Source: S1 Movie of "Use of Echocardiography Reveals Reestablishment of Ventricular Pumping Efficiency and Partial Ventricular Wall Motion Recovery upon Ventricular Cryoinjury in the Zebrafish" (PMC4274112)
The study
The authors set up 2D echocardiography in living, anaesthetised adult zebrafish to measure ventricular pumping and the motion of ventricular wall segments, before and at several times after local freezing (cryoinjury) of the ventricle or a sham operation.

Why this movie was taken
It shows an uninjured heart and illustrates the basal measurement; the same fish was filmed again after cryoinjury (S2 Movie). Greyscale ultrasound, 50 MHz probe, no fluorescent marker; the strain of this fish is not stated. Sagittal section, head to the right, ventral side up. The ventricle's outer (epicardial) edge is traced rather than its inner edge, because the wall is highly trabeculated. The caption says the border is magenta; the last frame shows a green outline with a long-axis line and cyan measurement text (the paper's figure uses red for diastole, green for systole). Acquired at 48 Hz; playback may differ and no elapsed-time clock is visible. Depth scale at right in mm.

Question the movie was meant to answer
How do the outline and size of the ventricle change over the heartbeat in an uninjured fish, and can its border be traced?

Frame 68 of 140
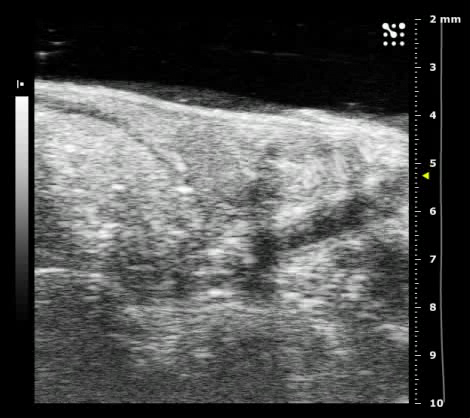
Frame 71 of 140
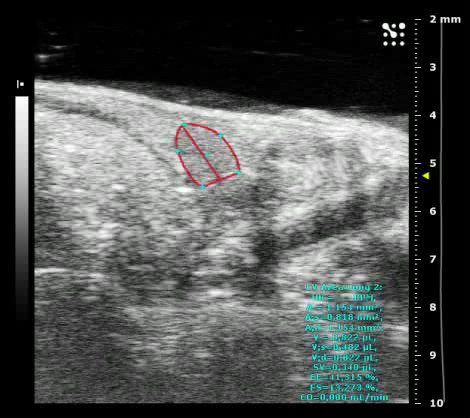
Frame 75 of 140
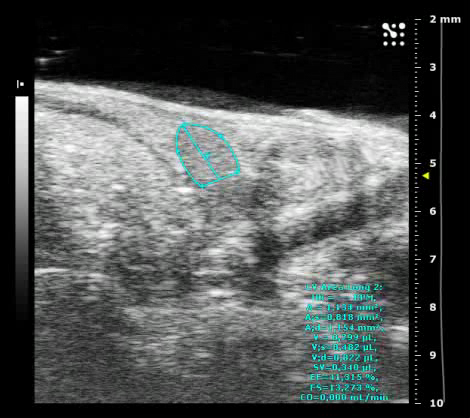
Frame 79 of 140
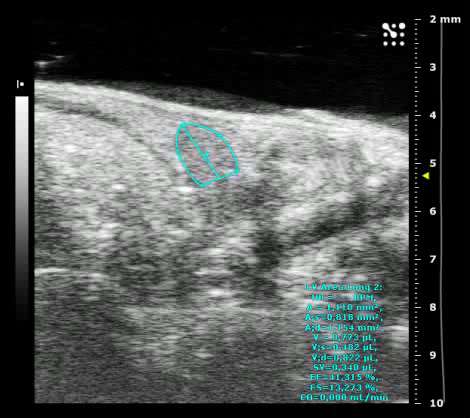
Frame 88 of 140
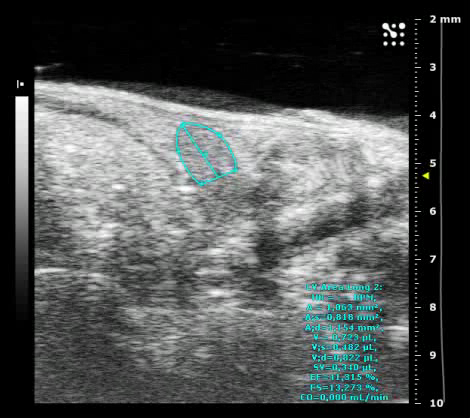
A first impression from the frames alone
A non-cardiac tissue slide may bias the systolic and diastolic traces. The tissue bordering the ventricle on the head side slides tailward by about 0.08 mm and back. It reaches its tailward limit at about the frame of the systolic trace (139), whereas at the diastolic trace (71) it is already on its way back. If this tissue presses on or blurs the headward epicardial border, the systolic outline could be drawn too small and the ejection fraction raised. A 0.04 mm border shift along about 1 mm of wall is about 0.04 mm², compared with a measured area change of 0.336 mm². The size of the bias is inferred.

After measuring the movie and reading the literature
Neighbouring tissue slides, but barely biases heart measurement
Tissue in front of one zebrafish's heart slides back and forth, but between the two heart outlines it moved only about 0.02 mm, too little to explain much of the measured pumping; whether the slide is independent of the heartbeat is not settled.

The test that would settle this, retracing many beats sorted by slide phase, cannot be run: the movie holds one diastolic and one systolic trace, the outlines between them shrink linearly, and the overlay covers the border. What follows is a bound for that pair.

The tissue on the head side of this uninjured ventricle does slide. Three of three patches move tailward and slightly ventrally by 0.06-0.08 mm and return, with limits near frames 63 and 135, a 70-71 frame cycle, while tail-side and deep tissue is nearly still. At the diastolic trace (71) it is on its way back; at the systolic trace (139) it is just past its tailward limit, as the reader said.

The bias is in the proposed direction but small. Between the traces the tissue moved 0.025 mm, not 0.04, and partly along the wall. Swept along the traced edge this is 0.004-0.007 mm2 of a 0.336 mm2 change, worth 0.5-1 point of the 41% ejection fraction; with all tailward motion pressing straight in, about 3 points. The traced base corner moved 0.21 mm. Whether the slide drags the border is unshown: one of five row bands follows it closely before frame 70, two moderately, one not, and one runs opposite.

Whether the slide is separate from the heartbeat is open. Ventricular speckle in this movie recurs at about 94 frames in 4 of 5 patches, against 71 for the slide, but a phase-randomised null matches that main peak in 15% of draws. S3 supports separation (slide 163, ventricle 103-115), though tail tissue there shares some of the motion. S6 suggests it: tissue stops before a ventricular episode. S4 speaks against: slide 137, ventricle 135. S2, the same fish after injury, shows no clear slide, and S10 cannot be tested. Weak ventilation is a plausible source, since restrained adult zebrafish ventilate at 1-6 Hz, but no gill is in view and the time base is uncertain: three movies are stamped "48 MHz" while captions say "48 Hz".

If the slide is unlocked, it adds scatter across beats, about 3 points and at most 9 with traces at opposite extremes; if locked, a constant offset. Neither was measured.

The passages searched and all five figures do not mention the slide; the paper ascribes its roughly 20% variability to small heart size. The nearest paper opened, PMC5278526, already averages beats and excludes those with motion artefact. What is left is an ordinary caution, sized in one fish.

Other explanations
1. The slide is beat-locked (heart, bulbus or atrium pulling nearby tissue, or breathing coupled 1:1 to the beat). For: S4 (137 v 135); S1 ventricular lag not significant. Against: S3 lags differ clearly; S1 patches 92-95 v 71 in 4 of 5. About 40% for S1.

2. Material upward bias of EF, as the reader proposed. For: direction is right (139 more tailward than 71); border band rows 152-162 follows the slide before frame 70 (r=0.87, about 4 px). Against: the other four bands give 0.56, 0.56, 0.1 and -0.81; the r=0.87 band does not return with the slide after frame 71; the traced base corner moved 0.21 mm, about ten times the slide's x-shift. About 10%.

3. Whole-fish or probe motion. Against in S1: controls nearly static. For, in S3 only: tail control shares part of the motion. <5% for S1.

4. Compression artefact. Against: smooth across keyframes, three patches agree. <3%.

5. Random error across beats and fish. At opposite slide extremes (0.068 mm) the swept area would be 0.020-0.023 mm2 (EF 38.1-38.5%), ceiling 0.061 mm2 (32.4%). If the slide is unlocked the sign would vary and this is scatter; if locked, as S4 may show, it would be a constant offset. Untested.

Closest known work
Nearest: PMC5278526 (passages opened): adult zebrafish echo with breathing preserved, 50 MHz probe at 141-200 frames/s, lateral resolution 75 um, averages at least three cycles and excludes beats with motion artefact. Same: motion is treated as corrupting the measurement. Left as new: only the measured size of a neighbouring-tissue slide against one pair of traces.

PMC4390243 (passages opened): adult zebrafish cryoinjury echo, started after operculum movements declined; no such bias measured in the passages read.

PMC9587047 (passages opened): ventilation and heart rate measured separately in restrained adult zebrafish; no ultrasound.

PMC11833147 (abstract only): heart and breathing rates from tissue motion in brain ultrasound.

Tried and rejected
Edge detection of the headward border in five row bands: bands disagree and jump between edges, and the overlay covers the border after frame 71, so the reader's refuting test could not be done. Sequential optical flow inside the ventricle drifted. Filled-overlay area was about half the on-screen values (leaky filling); used only for linearity. Whole-image search found no repeated or looped frames except the last pair.

My own first claim, that the slide is clearly unlocked from the beat, was tested with a phase-randomised null and a fifth movie and weakened: S1 p=0.15, S6 p=0.36, S2 no peak (best r -0.20, p=0.97), S4 lags equal. Correlation of slide speed with ventricular activity was 0.29 in S1, 0.17 in S3, 0.22 in S6, -0.23 in S2: weak, deciding nothing. The S3 ventricular lag changed from 103 to 115 with masking and trimming. S3 and S4 begin with about 10 duplicated frames; trimmed in S3, not in S4.

Searches for respiratory motion in adult zebrafish echo found no direct measurement.

